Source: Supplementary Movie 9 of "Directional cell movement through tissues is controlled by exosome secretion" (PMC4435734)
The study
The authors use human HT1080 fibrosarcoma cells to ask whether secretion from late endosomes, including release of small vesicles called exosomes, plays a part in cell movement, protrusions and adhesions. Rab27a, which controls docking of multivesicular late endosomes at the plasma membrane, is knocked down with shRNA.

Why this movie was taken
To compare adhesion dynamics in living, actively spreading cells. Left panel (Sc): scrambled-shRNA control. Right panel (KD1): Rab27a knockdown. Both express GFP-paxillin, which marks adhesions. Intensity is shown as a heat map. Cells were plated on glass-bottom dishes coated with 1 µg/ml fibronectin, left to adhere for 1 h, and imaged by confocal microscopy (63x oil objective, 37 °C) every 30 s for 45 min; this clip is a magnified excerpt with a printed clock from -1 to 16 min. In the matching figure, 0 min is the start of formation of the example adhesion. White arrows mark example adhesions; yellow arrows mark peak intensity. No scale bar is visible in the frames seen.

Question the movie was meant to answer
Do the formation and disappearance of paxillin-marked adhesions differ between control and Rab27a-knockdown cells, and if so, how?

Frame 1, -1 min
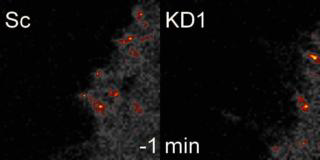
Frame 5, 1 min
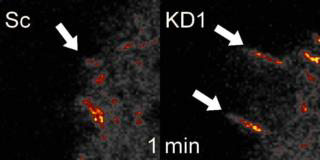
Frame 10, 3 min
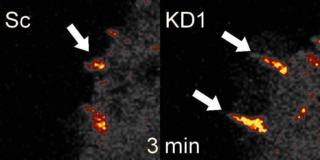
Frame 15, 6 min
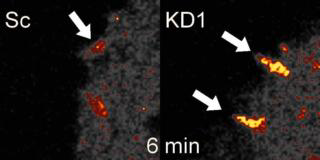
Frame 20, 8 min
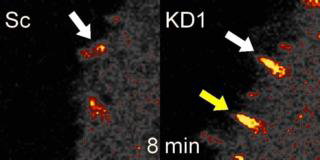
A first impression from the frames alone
Faint forerunner processes become elongated paxillin streaks in the knockdown cell but lead to weakly adhesive lamella in the control. Seen: in the knockdown cell, faint wisps precede both arrowed adhesions (frames 1-5), the streak beside the upper one (frames 21-24) and the streak below the lower one (around frames 17-22). Each gathers a narrow paxillin streak, mostly within a few frames. In the control, the process at frames 2-4 leaves only a small patch, and the larger one at frames 24-27 broadens into lamella with dim spots. Inference: the visible difference may begin with the kind of protrusion (rib-like and bundled versus sheet-like), before any difference in adhesion turnover. This is notable because losing secreted adhesive cargo might be expected to weaken, not favour, conversion of a protrusion into an adhesion. Different GFP-paxillin levels or local geometry could produce the same contrast.

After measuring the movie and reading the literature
Thin processes seed adhesions with Rab27a intact too
Some faint processes in the knockdown cell become bright elongated adhesions within one to two minutes, but most processes in either cell do not, and a cell with normal Rab27a does the same, so the brighter streaks in this clip cannot be pinned on losing Rab27a.

What cannot be tested comes first: the paper gives one magnified edge per condition, so no measurement here can assign a difference to Rab27a loss, and without an actin marker protrusion type is uncertain.

When a spreading cell pushes out a thin process, paxillin can gather along it and leave a radial adhesion. The first reader saw this in the knockdown but not the control. All 4 of 4 named knockdown events do become coloured streaks, 3 of 4 after a clear wisp, in about 1-2 min. The control's first process gives a shorter adhesion, and the one at frame 24 is swallowed by a sheet with only a brief dim spot.

Scoring every newly occupied elongated area by one rule changes the picture. Most fail in both cells. Any adhesion-level signal (0.40) is reached by 8 of 22 in knockdown and 7 of 28 in control, p=0.54. Bright signal (0.50) is reached by 7 of 22 against 1 of 28, p=0.015. So this clip does contain more bright streaks in the knockdown, which counts against dismissing the contrast; but events are linked, one knockdown adhesion is counted repeatedly, and each group is one cell.

A rib-versus-sheet split does not hold: a veil joins the first two knockdown ribs, and the control frame-24 event starts as a rib.

The key outside check is Movie 8, an HT1080 cell with no knockdown. Four of four cleanly measured, author-arrowed processes become paxillin streaks in 1-2.5 min; unselected, 7 of 31 do. The authors print it in Fig. 7a. The sequence therefore does not require knockdown. Equal strength or frequency is not shown, because imaging and markers differ.

Possible reasons for the brighter streaks, all inferred: the control box is on one flank of an asymmetric cell that has streaks elsewhere, the knockdown cell is round with streaks all round; knockdown brightness drifts up late, though the difference is present earlier; published adhesion lifetime is longer in knockdown.

The nearest opened paper (PMC4167701) already describes filopodial shaft adhesions that elongate when a lamellipodium overruns them and fail when it passes without pausing. A later same-group paper reports fewer filopodia when exosome secretion is blocked, opposite to a rib-favouring effect.

Conclusion: known process-to-adhesion conversion, with more bright streaks in one knockdown clip. Whether knockdown causes that is open.

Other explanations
Shares of the remaining probability or contributions, not exclusive.
1. Knockdown makes rib-like rather than sheet-like protrusion: about 7%. For: visual impression. Against: veil joins the ribs; elongated newly occupied areas are 22 of 51 in knockdown and 28 of 35 in control (a poor proxy, as strips along an edge also count); the later same-group study reports fewer filopodia after blocking exosome secretion.
2. Knockdown truly yields brighter or larger adhesions per converting process, in line with published longer lifetime (7.0 vs 10.7 min): about 20%. For: 7/22 vs 1/28 at 0.50. Against: one cell per condition; published peripheral adhesion number is unchanged.
3. GFP-paxillin level/display: contributor, about 25%. Lamella medians match early (about 0.18-0.21 both, frames 1-13) but later 0.318 knockdown vs 0.235 control at frame 31. Against as the sole cause: the bright difference exists in frames <=19 (1/18 vs 6/17, p=0.041).
4. Sheet passes the rib too fast for its adhesion to stabilise: contributor, about 35%; plausible for control frames 24-28, no actin marker.
5. Noise/compression: under 3%.

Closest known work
Nearest: PMC4167701 (opened passages; Hu 2014). Same: filopodial shaft adhesions elongate as the lamellipodium overruns them, and fail to stabilise if it passes without pausing; it cites paxillin-marked cases in fish fibroblasts. Differs: rat fibroblasts, integrin marker, no Rab27a.
PMC4435734 (source, opened): same sequence in Rab27a-intact HT1080 (Fig. 7a, Movie 8); no conversion score.
PMC12803517 (opened passages; eLife 2026, same group): exosome secretion precedes and promotes filopodia; Rab27a-KD reduces filopodia in B16F1 and was quantified in HT1080; notes frequent filopodia near secretion and adhesion sites in the 2015 movies. Differs: counts filopodia, not conversion (in passages read).
PMC6345628 (not opened, abstract only): adhesion proteins in filopodia tips and shafts.
Left as new: only an untested question, conversion strength per process after Rab27a loss.

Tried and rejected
Against my reading: bright-streak conversion differs in the clip, and the control's lower adhesion is elongated only at the looser threshold. Against the first reader: most knockdown processes fail, and no difference at 0.40. First unselected detector counted moving arrows and repeats loosely and its print was cut; replaced by a check, which masks prior arrows and merges near repeats but still counts the upper knockdown adhesion more than once. First Movie 8 boxes (7 arrowed events) were partly misplaced; only A-D were re-run; E-G crossed later or weakly in a check and are not counted. The control first-process ROI is mixed with a neighbour in frames 1-3. Late knockdown interior null included bright pixels (95th percentile 0.72), so was not used. Movies 3, 5, 7 not usable.

